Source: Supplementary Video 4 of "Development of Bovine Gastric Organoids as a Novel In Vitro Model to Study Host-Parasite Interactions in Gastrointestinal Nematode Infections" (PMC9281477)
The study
The authors grow organoids from calf abomasum (gastric stomach) glands in Matrigel and use them to study early interactions with the cattle stomach worm Ostertagia ostertagi. The organoids are typically spherical, with a single epithelial layer around a central lumen.

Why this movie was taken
It compares day 14 organoids under four conditions, one per panel. CTRL (top left): medium only. Oost L3 (top right): about 100 live exsheathed third-stage larvae added to the well. Hi-ES (bottom left): larval excretory/secretory products heated at 90°C for 40 min. ES (bottom right): the same products unheated, as filtered medium in which larvae had been kept. Unstained light microscopy, 5x objective, grey scale; no fluorescent markers. Each panel is a representative field from a separate well. One image per hour, 0 to 10 h, clock at bottom left. Scale bar 100 µm.

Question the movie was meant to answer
Does the appearance of the organoids change over 10 h with live larvae or their products, compared with medium alone, and does heating the products make a difference?

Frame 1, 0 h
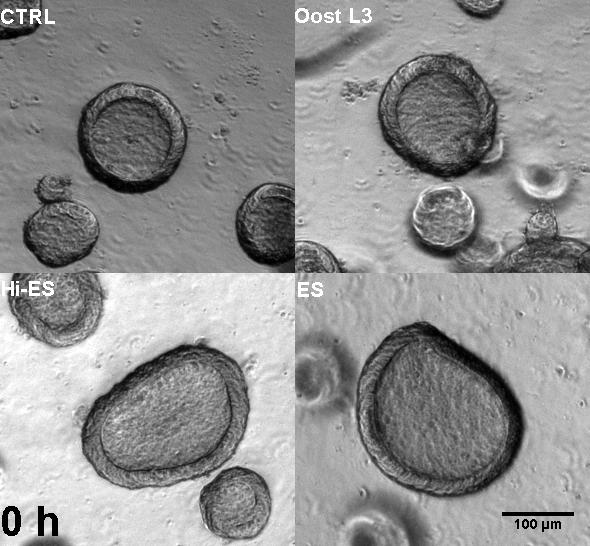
Each organoid is a closed epithelium grown from calf abomasal gland cells: a single layer of tightly joined cells around a fluid-filled lumen. In comparable sheep abomasal organoids the apical, actin-rich surface faces the lumen (PMC8456012), so basal surfaces here probably rest on the Matrigel. In epithelial cysts like these, ion transport draws water into the lumen, tight junctions retain it, and the resulting pressure is balanced by wall tension. Lumen size and wall thickness therefore report on secretion, barrier integrity and contractility together, though they cannot separate them.

The experiment challenges this balance with live larvae or their secreted products. Heating should unfold most proteins, so an effect seen only with unheated ES would point to heat-labile factors such as enzymes. Soluble products probably reach the basal side first, whereas in cattle the larvae enter the gland lumen.

At 0 h the epithelia look healthy in all four conditions: the main organoids have continuous walls about 20-28 µm thick and open lumens, without obvious shedding or collapse. They do not start alike. Control is round and about 150 µm across and the L3 organoid about 170 µm, whereas ES is about 230 µm with one pointed corner and Hi-ES is an oval of roughly 180 by 250 µm, so each must be judged against its own start. A blurred band in the L3 well could be an out-of-focus larva, but no contact with an organoid is evident.

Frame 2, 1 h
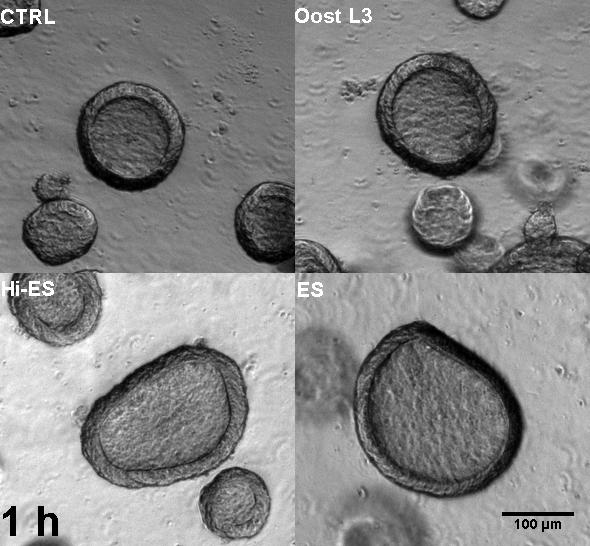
The first change is subtle: the walls of the epithelia exposed to unheated ES or live larvae are already a little thinner, which may be the beginning of lumen filling. The ES wall narrows from about 27 to 23-24 µm and the L3 wall from about 25 to 21-24 µm, while the Hi-ES wall stays near 25 µm. Both outlines widen by only about 1%, so the lumen gains mostly at the expense of wall thickness, as expected if cells begin to flatten. A focus shift, evident from the blurred neighbours in the ES well, could also alter apparent wall thickness, so this is a hint rather than an established response.

No epithelium loses its pressure balance in this hour. Walls stay continuous, lumens stay open, and no organoid collapses or visibly sheds cells. A large breach of the tight junctions would probably let lumen fluid escape and the wall sag within this time, so neither larvae nor ES causes gross, rapid barrier failure here. Subtle leakage, signalling or changes in gene expression would not show. Control and Hi-ES are essentially unchanged in size.

The blurred band in the L3 well has gone, which fits a motile larva swimming away above or below the focal plane, though drifting material remains possible. No larva is seen touching or entering an organoid.

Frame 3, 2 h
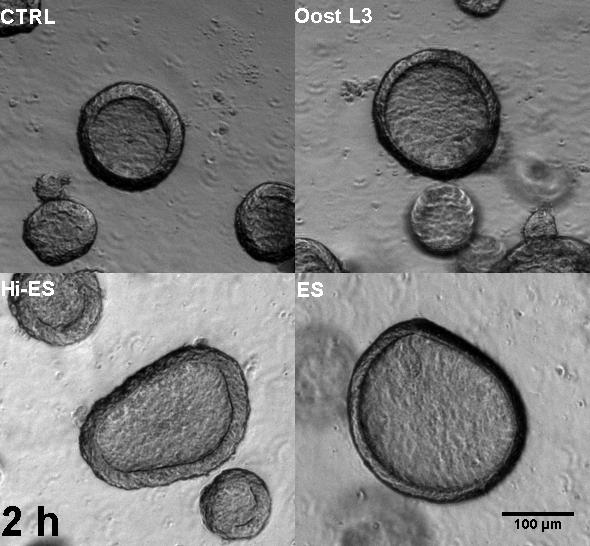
The organoids exposed to live larvae or unheated ES are now swelling, most simply because fluid is entering the lumen faster than it leaves. Both main organoids widen by about 6% within the hour, the lumen enlarges and the wall thins, as expected if much the same cell volume is stretched around more fluid. A focus shift alone would not readily expand the outline and thin the wall together. The small ES widening at 1 h was therefore probably the start of this.

Control is unchanged and Hi-ES nearly so, which hints that a heat-labile larval product is responsible, though one main organoid per well cannot establish it. That product might stimulate chloride-driven secretion or relax the actomyosin that holds wall tension; these images cannot distinguish them. Swelling requires a barrier that still retains fluid, so it argues against gross leakage. No larva is visible at the L3 organoid, so contact may not be necessary.

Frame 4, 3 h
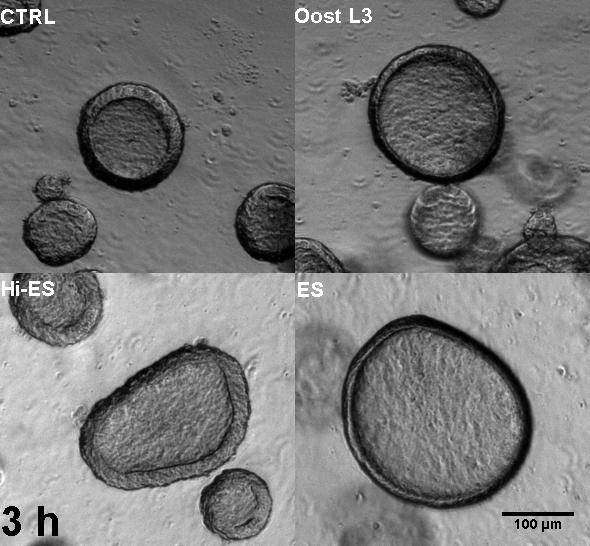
The L3 and unheated ES organoids keep inflating at about the same pace, so fluid is probably still entering the lumen faster than it escapes. Each widens by another 6-7%, which for a roughly spherical cyst means about 20% more enclosed volume in an hour. The wall narrows further, to about 15-17 µm, and stays continuous, so the cells are probably flattening as the sheet stretches. The ES organoid's outline also becomes rounder and smoother, as expected when internal pressure pushes out an irregular wall.

Steady growth over two intervals makes a brief disturbance or focus drift unlikely. Sustained secretion, with or without wall relaxation, fits better, and the barrier must still hold most of the fluid.

Control and Hi-ES do not measurably change, and Hi-ES keeps its thick wall and angular shape, strengthening the case for a heat-labile product. The small organoid abutting the L3 cyst seems slightly larger, but its blurred edge leaves this uncertain. Again, no larva is visible in contact.

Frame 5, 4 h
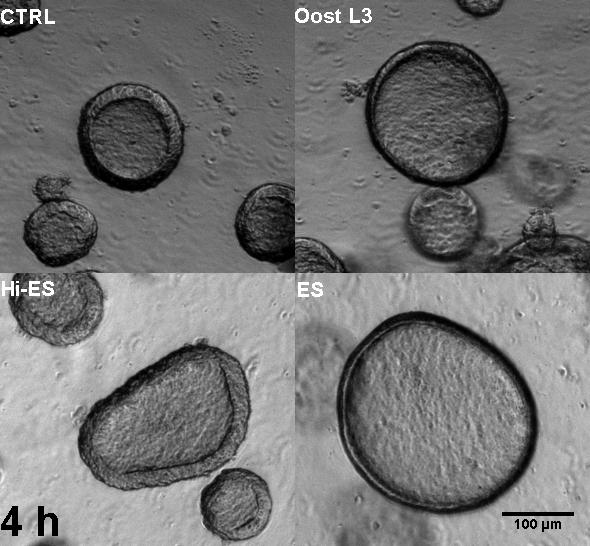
The unheated ES organoid inflates for a third hour at nearly its earlier pace, while the L3 organoid still grows but shows a first sign of easing. Both widen by about 5%. In wall movement, which for a near-spherical cyst approximates net fluid entry per area of epithelium, ES advances 6-7 µm against 7-7.5 µm in the last hour, and L3 about 4.5 µm against 6 µm. The edges move outward on opposite sides, as expected if pressure is pushing the whole epithelium out. Since 1 h, both diameters have grown by about 18%, meaning some 65% more enclosed volume if the cysts are near spherical.

Their cell sheets must therefore cover about 40% more surface. New cells are unlikely to provide that in three hours, and the thinned wall points to stretching of existing cells. A simple osmotic jump would probably have levelled off by now, which favours continuing ion and water transport, perhaps with wall relaxation. The wall shows no break or sag, so it probably still seals.

Not every structure in the L3 well stays smooth: a small dome of epithelium sitting on the large organoid at the field's lower edge becomes folded and lobed, perhaps by buckling or partial collapse, though a change of focal plane is possible. The small neighbour of the L3 cyst again looks marginally wider. Control stays unchanged and Hi-ES nearly so.

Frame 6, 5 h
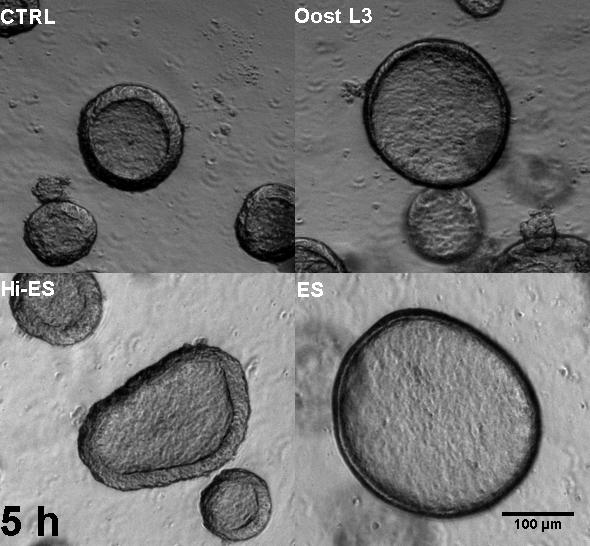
The two swelling epithelia begin to diverge: the organoid exposed to unheated ES keeps taking up fluid at close to its previous rate, while expansion of the L3 organoid eases for a second hour. ES widens by about 4%, or some 13-14% more enclosed volume if near spherical, its wall advancing about 6 µm. L3 widens by about 3%, or 10% in volume, its wall advancing about 3 µm against 4.5 µm before. In the L3 organoid the stretched epithelium and surrounding Matrigel may be resisting more, secretion may be weakening, or more fluid may be leaking back between cells. Both walls remain narrow, continuous and taut, so the barriers still hold most of the fluid.

The small organoid abutting the L3 cyst has now widened by about a further 4%. Its edge is soft, but repeated growth in the same direction makes real swelling more likely, suggesting that the response is not peculiar to one organoid. The lobed dome on the large organoid at the lower edge now bulges to one side instead of regaining its smooth shape.

Control and Hi-ES organoids, including their smaller neighbours, keep their size and thick walls. This still favours a heat-labile larval product over an effect of time in culture.

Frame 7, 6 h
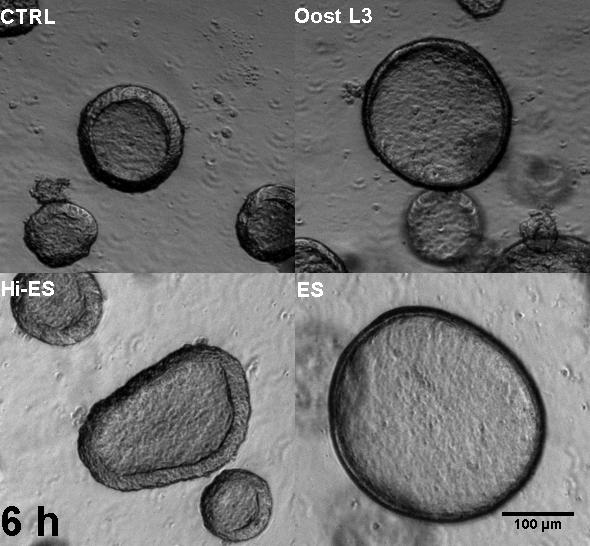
The two swelling epithelia diverge further. The organoid exposed to unheated ES still takes up fluid at nearly its previous pace, widening by just under 4% to roughly 300 µm, or some 12% more enclosed volume if near spherical. The L3 organoid adds only about 2%, some 60% of its last increment, and its small neighbour widens little. The slowing in the L3 well has now lasted three intervals, so it is real.

In the main L3 organoid, net fluid entry per area of epithelium has fallen, perhaps because the stretched wall and Matrigel resist more, secretion is waning, or more fluid leaks back. Lower exposure to larval product is also possible, but one field per well cannot separate treatment from organoid differences. Both walls remain taut and continuous, without sagging, so the barriers still hold pressure and neither organoid has ruptured.

Control and Hi-ES organoids keep their size and thick walls, so the contrast between heated and unheated products persists.

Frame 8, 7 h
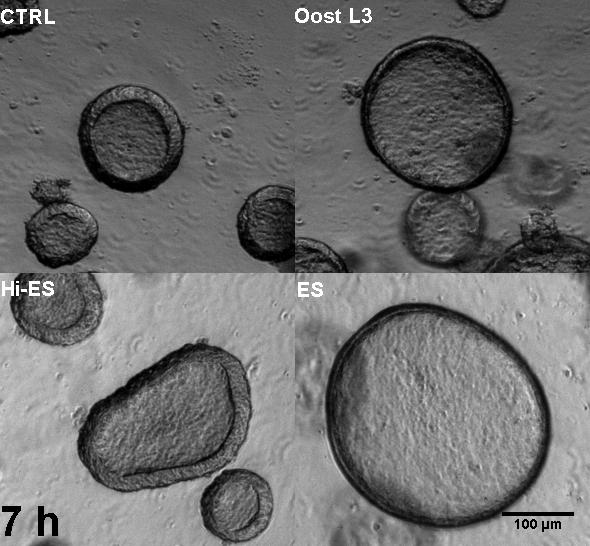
The unheated ES epithelium keeps filling its lumen without loss of pace, while filling of the L3 epithelium slows again. The ES organoid widens by about 3.5% along both axes to roughly 310 µm, adding some 11% to its enclosed volume if near spherical; that volume is now probably about 2.4 times its starting value. The L3 organoid widens by just over 1%.

For a near-spherical cyst, outward movement of the wall approximates net fluid entry per area of epithelium. The ES wall advances 5-6 µm in the hour, much as in the last, against about 1.5 µm in L3. The falling percentage in ES therefore largely reflects its larger size, not necessarily weakening secretion. The L3 cyst is probably nearer a balance between fluid entry, leak and wall resistance, but has not reached a plateau.

Both walls stay taut and unbroken, so the stretched cells still seal the lumen. Control and Hi-ES organoids remain essentially unchanged, with thick walls.

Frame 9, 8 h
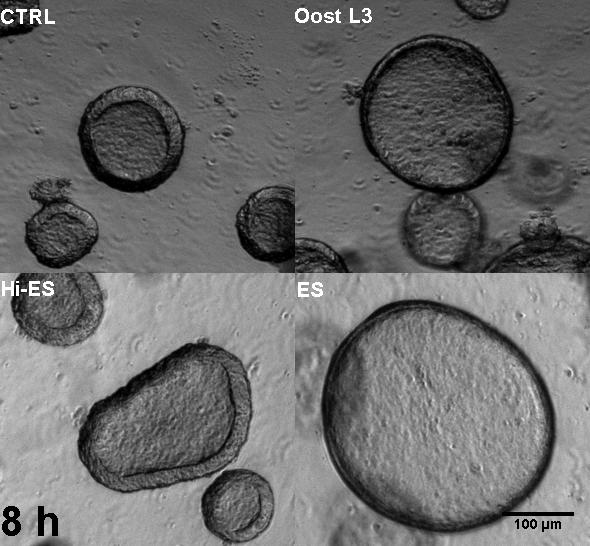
The epithelium exposed to unheated ES is still filling its lumen without loss of pace, while the L3 organoid grows only slowly and may be starting to shed cells. The ES organoid widens by about 3.5% to about 325 µm, or roughly 11% more enclosed volume if near spherical. Its wall advances 5-6 µm, matching the last two hours, so net fluid entry per area of epithelium is holding. The L3 organoid adds just over 1%, as in the last hour.

The ES epithelium has stretched proportionally more than the L3 one, so a general limit on cell stretching is a less likely reason for the L3 slowdown. Weaker secretion, more leak or less larval product there are all possible; differing wall stiffness is not excluded.

Dark clumps now stand out over the L3 lumen, one of them forming a broad cluster. Particles outside the organoid are no sharper than an hour ago, so a general refocusing does not easily explain them; they could be cells or debris released into the lumen, or part of the enlarged upper or lower wall coming into focus. The ES lumen shows no such increase. Both walls remain unbroken, and control and Hi-ES organoids do not measurably change.

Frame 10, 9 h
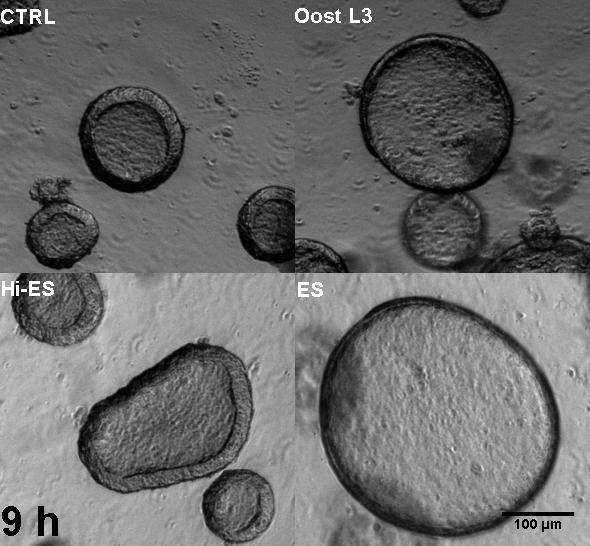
The epithelium exposed to unheated ES still drives net fluid into its lumen at a nearly steady rate, while the L3 epithelium is close to balance. The ES organoid widens by just over 3% along both axes, to roughly 330 µm. Its wall advances about 5 µm, so fluid entry per area of epithelium has not clearly weakened. If near spherical, it now encloses almost three times its starting volume within about twice the surface. Its thin wall stays unbroken, so the cells have probably flattened greatly without losing their seal.

The L3 organoid gains only about 1%, so secretion there is now nearly offset by leak and wall resistance. The dark clumps over its lumen persist in the same place and at nearly the same extent, so they are not a one-frame flicker. Cells or debris released into the lumen are a reasonable guess, since rounded, cell-sized particles also gather in the lumen of a larva-exposed day 7 organoid in the paper's companion movie, but without a marker they could still be wall structure. An out-of-focus body beside the organoid turns from rounded to angular; a collapsing organoid is possible, but focus could explain this too.

Control and Hi-ES organoids remain unchanged, so the heat-sensitive difference persists.

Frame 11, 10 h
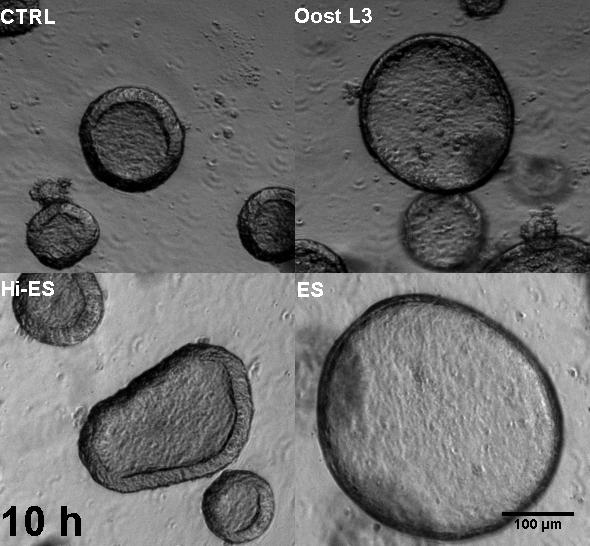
The epithelium exposed to unheated ES is still filling at the last time point, perhaps a little more slowly, while the L3 epithelium sits near balance. The ES organoid widens by just under 3% to about 340 µm. Its wall advances about 4.5 µm against 5 µm before, a difference too small to establish slowing. If near spherical, it now encloses over three times its starting volume, and its thin, unbroken wall must still seal well. The L3 organoid gains only about 1%, but keeps its taut, enlarged form instead of deflating. Dark clumps remain over its lumen for a third frame, paler but about as extensive, while the ES lumen stays clear.

The blurred body beside the L3 organoid looks rounded again, so the possible collapse raised at 9 h was probably a focus effect.

Control and Hi-ES organoids end with thick walls and nearly their starting size: control is about 4% narrower than at 0 h, and Hi-ES about 2% larger overall. Across 10 h, the pattern fits a heat-labile larval product promoting net fluid entry, perhaps with wall relaxation. Single fields and unequal starting sizes limit this inference, and the movie identifies neither the molecule nor the transport pathway.

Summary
An abomasal organoid is a sealed, single-layered epithelium whose lumen size reflects fluid entry, leak and wall tension. At 0 h all four wells held intact, thick-walled organoids. The L3 and unheated ES walls were slightly thinner by 1 h, and by 2 h both organoids were clearly swelling, most simply because fluid entered faster than it escaped. By 3 h the ES organoid had also lost its irregular outline and become rounder.

L3 expansion eased from 4-5 h and nearly stopped by 8-10 h, with the diameter rising from about 170 to 220 µm and the wall thinning from about 25 to 12-14 µm. ES swelling continued to 10 h, from about 235 to 340 µm, or roughly three times the enclosed volume if near spherical, with a wall of about 10 µm. The ES surface roughly doubled in ten hours, so existing cells probably flattened and stretched more than new cells were added. Both walls stayed taut without visible rupture, so they still retained fluid. Control drifted from about 154 to 148 µm, and Hi-ES kept its thick wall and grew only about 2%.

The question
The movie answers partly. Within these fields the answer is clear: live larvae and unheated ES are accompanied by organoid swelling and wall thinning, while medium alone is not, and heating the products nearly abolishes the change. The 0, 3 and 10 h frames show this best, and 5 to 8 h shows L3 slowing while ES continues. Loss with heating points to a heat-labile component, and makes nutrient depletion or altered salt content of the larval medium less likely. One field per well, unequal starting sizes and few organoids prevent a firm general conclusion. Larval contact, secretion and wall relaxation cannot be separated here.

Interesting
1. L3 swelling levels off while ES continues. In the paper's day 7 movie a larva-exposed organoid likewise swells fastest over the first 5 h and then slows, so the slowing may be a feature of the larval response rather than of one organoid. From 8 h, persistent dark clumps also appear over the L3 lumen but not the ES lumen, possibly shed cells, as particles gather in the day 7 organoid too. The kinetic difference is clear; its cause, and the identity of the clumps, are unknown. Test with an ES dose series, washout and a dead-cell dye, and with CFTR or NKCC1 inhibitors alongside luminal dextran leak and myosin inhibition; in human gallbladder organoids, swelling can persist without functional CFTR (PMC9171199).

2. Organoids in the L3 well may respond unequally. The small neighbour widens by about 20-25% over 10 h and is pushed aside, the visible margin of the large organoid at the lower edge moves outward only a few micrometres, and the cropped organoid at the upper edge barely changes. A dome on that lower organoid turns from smooth to lobed between 3 and 5 h. Soft edges and cropping make confidence moderate to low. Cell composition or local exposure could differ; test by 3D tracking followed by staining for gastric cell types.

3. The Hi-ES organoid changes shape without much growth: it lengthens by about 6% while narrowing slightly, and one flank straightens between 0 and 5 h and stays flat. Low luminal pressure or local contraction might explain this, or focus and rotation. Confidence is low; test with 3D imaging and phospho-myosin staining, including heated unconditioned medium.

